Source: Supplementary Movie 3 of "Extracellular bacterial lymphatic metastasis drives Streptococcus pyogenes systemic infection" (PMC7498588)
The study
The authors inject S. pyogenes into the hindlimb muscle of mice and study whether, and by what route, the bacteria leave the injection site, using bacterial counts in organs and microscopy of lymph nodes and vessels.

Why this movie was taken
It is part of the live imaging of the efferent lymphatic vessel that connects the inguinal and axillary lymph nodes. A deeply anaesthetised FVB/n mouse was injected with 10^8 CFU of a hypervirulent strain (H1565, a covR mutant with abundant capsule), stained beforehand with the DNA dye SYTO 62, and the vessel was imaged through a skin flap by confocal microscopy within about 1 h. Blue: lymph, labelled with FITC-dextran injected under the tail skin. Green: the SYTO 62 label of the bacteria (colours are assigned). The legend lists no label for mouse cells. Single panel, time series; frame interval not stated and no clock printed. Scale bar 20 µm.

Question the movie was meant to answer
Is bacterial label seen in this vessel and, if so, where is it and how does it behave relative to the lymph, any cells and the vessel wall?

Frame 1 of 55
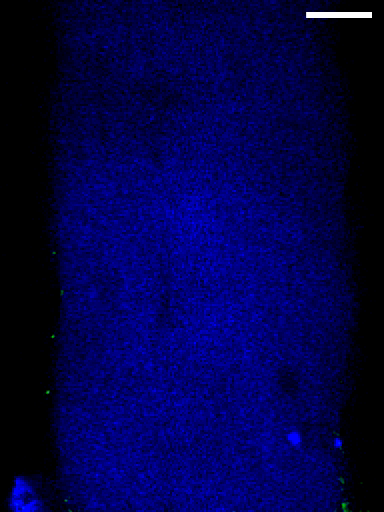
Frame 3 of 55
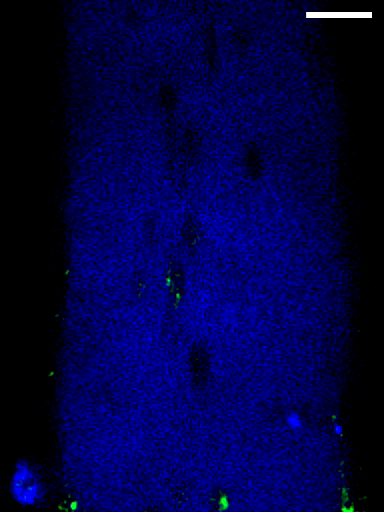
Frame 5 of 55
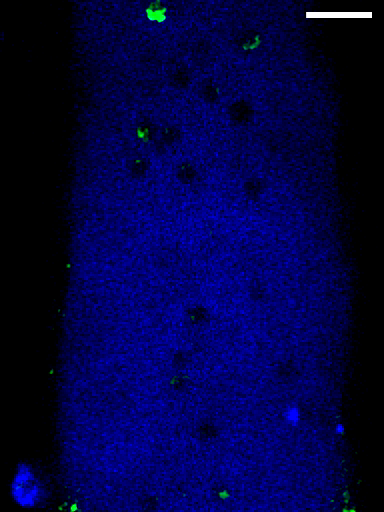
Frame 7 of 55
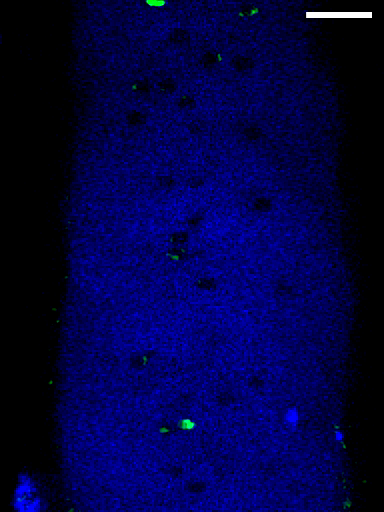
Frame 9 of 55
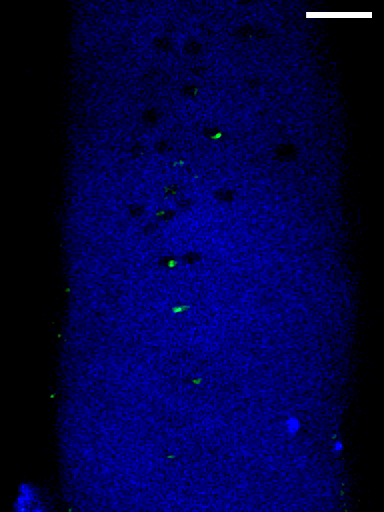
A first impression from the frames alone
The luminal dextran-bright body seems to swing relative to its wall neighbour, in the direction of fast flow. The notes treat this body as fixed, but its axial offset from the margin body changes. Read from the contact sheets, the two are nearly level in frame 1. The luminal body then lies roughly 7-8 µm farther toward the far end by frames 11-13 and stays about there through most of the middle of the movie. The offset shrinks to roughly 5 µm in frames 45-49, when cells are stretched by fast flow toward the bodies, and returns to about 8 µm in frames 51-55. Slow backflow in frames 36-41 does not shrink it. Rigid tissue drift would move both bodies together. Inference: the body is tethered and bent by drag, or it sits on a compliant structure such as a valve leaflet. A leaflet here would bear directly on the backflow. Differential sliding of wall layers at different depths is the main alternative.

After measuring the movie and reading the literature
A spot inside a lymph vessel shifts during surges
One dye-filled spot in one mouse lymph vessel slides a few micrometres along the vessel, mostly but not only when lymph surges, while the side walls stay together; what moves it, and whether it sits on a valve, is not known.

First, what could not be shown. No depth stack, valve marker or cell marker exists for this movie, and it holds only two fast-flow episodes. The test of whether the body swings both ways with flow came out negative.

The movie shows a lymph vessel between two nodes in which lymph surges, stalls and reverses. Near its lower right wall lies a dextran-bright body inside the vessel outline (L), beside a smaller one on the margin (W). The first reader saw their axial spacing change. Tracking confirms it for this one body in one movie. Across 29 distinct scans the offset runs from 1.5 µm in frame 1 to about 8 µm in frame 11, stays near 7-8.5 µm in frames 19-41, falls to about 5 µm in frames 45-49 and recovers. A bacterial spot on the opposite wall shows that L is the mover: W holds within 10 px of it, L wanders 27 px.

The link to flow is partial. In 5 of 5 scans with downward-stretched cells L lies downstream of its resting place relative to the opposite wall, and in 4 of 5 the offset from W is below the resting range. In frames 43-45 L moves 5 px with the surge while both margins are still, without loss of focus. But upward flow does not push L the other way: 0 of 7 scans exceed the resting offset. Of five intervals in which L moves while the margins are still, three fit a surge starting or ending and two do not. Overall correlation with flow is -0.36, weaker than that with tissue position at 0.55. Slow backflow has no consistent effect.

Two explanations are about equally likely. L may be attached to something soft and pushed by strong surges (about 40%). Or L may lie on the near or far wall, which slides relative to the side margins as the vessel or skin flap moves (about 40%). Attachment, identity and force are all inferred. A valve leaflet is less likely (about 8%): there is a faint dark band from L's companion to the margin, but no leaflet or closure is seen, and the changing L-W distance excludes a stiff in-plane hinge. Fading in frames 51-55 points to a focus change there.

The paper does not mention these bodies or valves in the parts read. None of four opened movies can test it. Moving valves are known from lung lymphatics (PMC11837973) and from models (PMC6650476). What remains is a real but small movement with an unsettled cause.

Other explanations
1. Sliding of the near or far wall, where L could sit, relative to the side margins as the vessel or skin flap moves: about 40%, equal to the flow reading. For: tissue position tracks offset (+0.55); tissue moves about 30 px in the same 2 episodes; W and the opposite wall shear by 10 px; motion is almost purely axial. Against: same W position (428-429 px; frames 3, 5, 49, 51) with offsets of 8, 14, 18 and 24 px; L moves in 5 intervals with still margins. The unseen wall could still have moved.
2. Valve leaflet carrying L: about 8%. For: a faint dark band from L's dark companion to the margin near W in averages of quiet frames. Against: no leaflet resolved, no closure or seal seen, L-W distance varies 43.9-54.0 px, which excludes a rigid in-plane hinge at W but not a flexible or out-of-plane leaflet.
3. Focus change through an oblique body: about 10% for the main effect; likely contributes in frames 49-55 (area falls to 52-73 px).
4. Raster distortion: below 2%; tissue motion up to 20 px per scan gives about 1 px.

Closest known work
Nearest opened: PMC11837973 (passages read), intravital imaging of mouse lung collecting lymphatics, valves opening and closing with ventilation. Same: luminal structure moving in a live lymphatic. Differs: reporter-labelled leaflets, lung, no dextran-bright body.
PMC6650476 (opened, a check, passages read): simulation of flexible lymphatic leaflets and backflow. Same: flow-driven compliance. Differs: model.
PMC6440485 and PMC5347029 (not opened; search openings only): leucocytes arrested or crawling in lymphatics. Differs: active behaviour.
PMC7498588 (source, opened): not reported.
Left as new: only a single unidentified body in one postnodal vessel that shifts axially relative to both margins.

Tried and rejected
Rigid drift: rejected. Raster distortion: too small. Offset as a pure function of tissue position: rejected, though tissue position correlates as strongly as flow. Two-way swing with flow sign: not supported; I had claimed it from frames 7-11 and withdraw it. Circular-shift p from a check: not relied on, two episodes only. Rigid in-plane hinge at W: rejected by changing distance. Lower-left body: cut by the frame edge. Cross-correlation flow in frames 11-32 and 43-45: unreliable. Automatic aspect ratio of frame 1: one faint cell, excluded. Peak-count detector in other movies: uninformative.

